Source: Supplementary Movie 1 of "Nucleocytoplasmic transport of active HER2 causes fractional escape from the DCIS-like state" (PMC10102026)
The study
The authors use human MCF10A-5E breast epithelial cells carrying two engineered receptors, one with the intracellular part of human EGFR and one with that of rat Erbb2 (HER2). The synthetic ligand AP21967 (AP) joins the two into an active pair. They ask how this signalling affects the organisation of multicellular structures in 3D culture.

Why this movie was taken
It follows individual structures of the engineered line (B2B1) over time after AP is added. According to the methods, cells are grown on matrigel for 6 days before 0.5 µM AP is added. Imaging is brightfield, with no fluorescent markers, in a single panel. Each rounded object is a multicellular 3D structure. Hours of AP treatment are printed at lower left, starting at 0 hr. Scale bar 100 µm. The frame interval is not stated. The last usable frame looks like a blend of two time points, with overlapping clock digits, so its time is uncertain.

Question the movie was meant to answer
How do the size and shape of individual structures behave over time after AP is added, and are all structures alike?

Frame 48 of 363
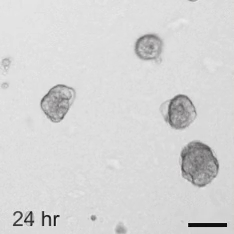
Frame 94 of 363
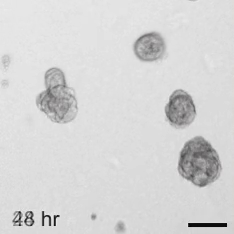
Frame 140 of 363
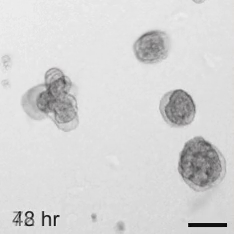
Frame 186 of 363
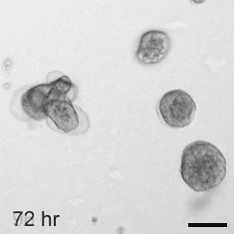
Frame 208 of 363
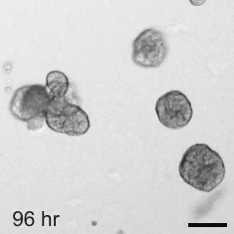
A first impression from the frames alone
Compact structures become irregular and then round up again, like an aborted escape. Frames: at 24 to 48 hr the largest develops a lobed margin and, in the clean 48 hr image, a strongly mottled interior of dark and pale patches; by 72 hr the patches are gone, the interior is evenly granular and the margin smoother. The oval one loses its indentation by 72 hr. Inference: these may have started the same remodelling as the responder and then reversed it through tension, adhesion or adapting signalling, so escape could depend on persistence rather than initiation. The mottling could instead be a focus difference.

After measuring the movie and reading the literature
One compact structure turns lumpy, then smooth again
After an engineered HER2–EGFR receptor pair was switched on, 1 of 3 compact balls of breast cells became lumpy and patchy for one or two daily images and then looked smooth again, but with one unrepeated movie and no untreated control this cannot be called an abandoned escape.

The tests that would decide this (untreated structures, focus stacks, hourly images, markers in single structures) are not in this paper, so the cause stays open. What can be checked is whether compact neighbours of the one multi-lobed "escapee" changed shape and recovered after an engineered EGFR–Erbb2 pair was switched on.

One of three clearly did. The movie's 363 frames are fades between seven stills. On those, the largest compact structure shows lobes by 24 h; its outline roughness goes from 2.4% at 0 h to 5.0% at 48 h and 2.2% at 72 h, stable over five thresholds, and its interior contrast doubles at 48 h only. Its rim is equally sharp throughout, so gross defocus is not the reason, and in-plane turning cannot change roughness; out-of-plane turning could. The oval structure is a partial case: it rounds up, but its notch changes side, and at 72 h a faded rim and dark central disc suggest overlapping lobes. The top structure shows no matching episode, though it is out of focus.

Several measurements speak against an aborted escape. At 48 h the responder's roughness is 17.3%, more than three times that of the largest compact structure, with three clefts of 5–6 pixels against about one. The responder is not comparably mottled at 48 h. In favour, the compact structure at 48 h is not far from the responder at 24 h, so the earliest stage does not separate them. Adapting signalling is not supported across the population: ErbB targets are still induced at 72 h.

I favour temporary unevenness during growth and cell movement, at slightly under even odds. The authors note that Ras–ERK activation restarts movement inside spheroids. Filling in by growth is unproven: the oval grew most while smoothing, the largest did not, and it shrank after 72 h. Refeeding around 48 h is a weaker rival: debris appears near the largest by 72 h, but timing is unknown.

Fig. 1d prints the same images without comment on this structure, and I found no account of reversal in the passages read. The nearest opened paper, PMC9463449, already shows tracked 3D structures changing shape class over time. What is left as new is one structure smoothing under continued inducer, a modest lead because escapees are scored by eye as three or more lobes.

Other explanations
1. Aborted escape, about 15%. Needs single-structure markers and a minus-AP series; neither exists. FOR: the largest at 48 h (5.0%) approaches the responder at 24 h (6.3%), and at 24 h the responder itself has no consistent cleft, so the earliest stage does not separate the two. AGAINST: at 48 h the responder is at 17.3% with three clefts; the responder is not comparably mottled at 48 h (8.1 versus 13.3); 1 of 3 structures. Loss of signalling is not supported for the population: AREG and DUSP6 remain AP-induced at 72 h versus time-matched controls. A single structure could differ.

2. Projection: 3D turning, or lobes above or below focus. About 25% for the largest, about 50% for the oval. In-plane turning of a rigid shape cannot explain the largest, because roughness does not change with in-plane rotation yet falls 2.3-fold. Out-of-plane turning is not excluded. FOR the oval: notch changes side; dark disc and faded rim at 72 h; best-fit turns between daily outlines are inconsistent and not diagnostic. AGAINST for the largest: rim focus unchanged. The rebuttal says rotations mostly disappear after four days.

3. Culture handling, about 10%. A four-day refeed schedule would fall on Day 8, about 48 h of AP. FOR: a diffuse smear appears near the largest between 48 and 72 h (darkness 8.0 to 35.3). AGAINST: refeed time unknown; responder did not round; no clear match at the later refeed (largest 2.5 to 2.3%, oval 3.1 to 2.8% from 120 to 168 h).

4. Death and clearance or temporary lumen-like spaces, about 5%. FOR: pale interior patches. AGAINST: no marker; lobing precedes them.

5. Dissolve or compression artefact: excluded for the largest; plateau stills are clean and Fig. 1d shows the same mottled 48 h structure.

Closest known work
NEAREST OPENED: PMC9463449 (Traject3d, passages). Same in kind: label-free tracking of single 3D structures shows they move between shape classes over time, and static snapshots likely underestimate state oscillations. Differs: the passages concern existing cell lines such as PC3 derivatives, not induced ErbB activation in MCF10A. Left as new: one compact MCF10A-derived structure lobing and smoothing under continued AP.

PMC10102026 (source, opened): same images; divergent DE and non-DE fates. Differs: no temporary lobing described.

PMC8070162 (passages): EGF/stiffness-triggered MCF10A acini show transient, oscillating pushing and pulling before basement-membrane breach. Differs: minutes to hours, small protrusions.

PMC12849879 (passages): two-phase remodelling of acini after stiffening. Differs: fixed samples, circularity does not recover.

PMC2754445 (passages): Neu/ErbB2 multi-acinar structures at endpoint. Differs: no tracking.

PMC2716497 (keyword look only, nothing useful). PMC3944432 (not opened; listing).

Pearson & Hunter 2007, motile cells in noninvasive acini: cited in the rebuttal, the id I tried was unavailable; a lead only.

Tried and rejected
Low-threshold outlines merged debris with the largest structure and gave falsely low circularity at 72–168 h; some a check values share this. Replaced by debris-excluded outlines. A check returned nothing. The a check roughness of the oval at 24 and 72 h and of the top structure is unreliable. The concavity test missed the oval's visible 0 h notch, so its notch history rests partly on inspection. My earlier claim that both structures smooth while gaining area fastest is withdrawn: it holds for the oval, not for the largest. My claim that later concavities all coincide with debris is also withdrawn: a 0.9 px one at 96 h does not (one threshold). Dividing mottling by mean darkness did not remove the 48 h peak. Outline-rotation fits were not diagnostic. Searches found no direct match.

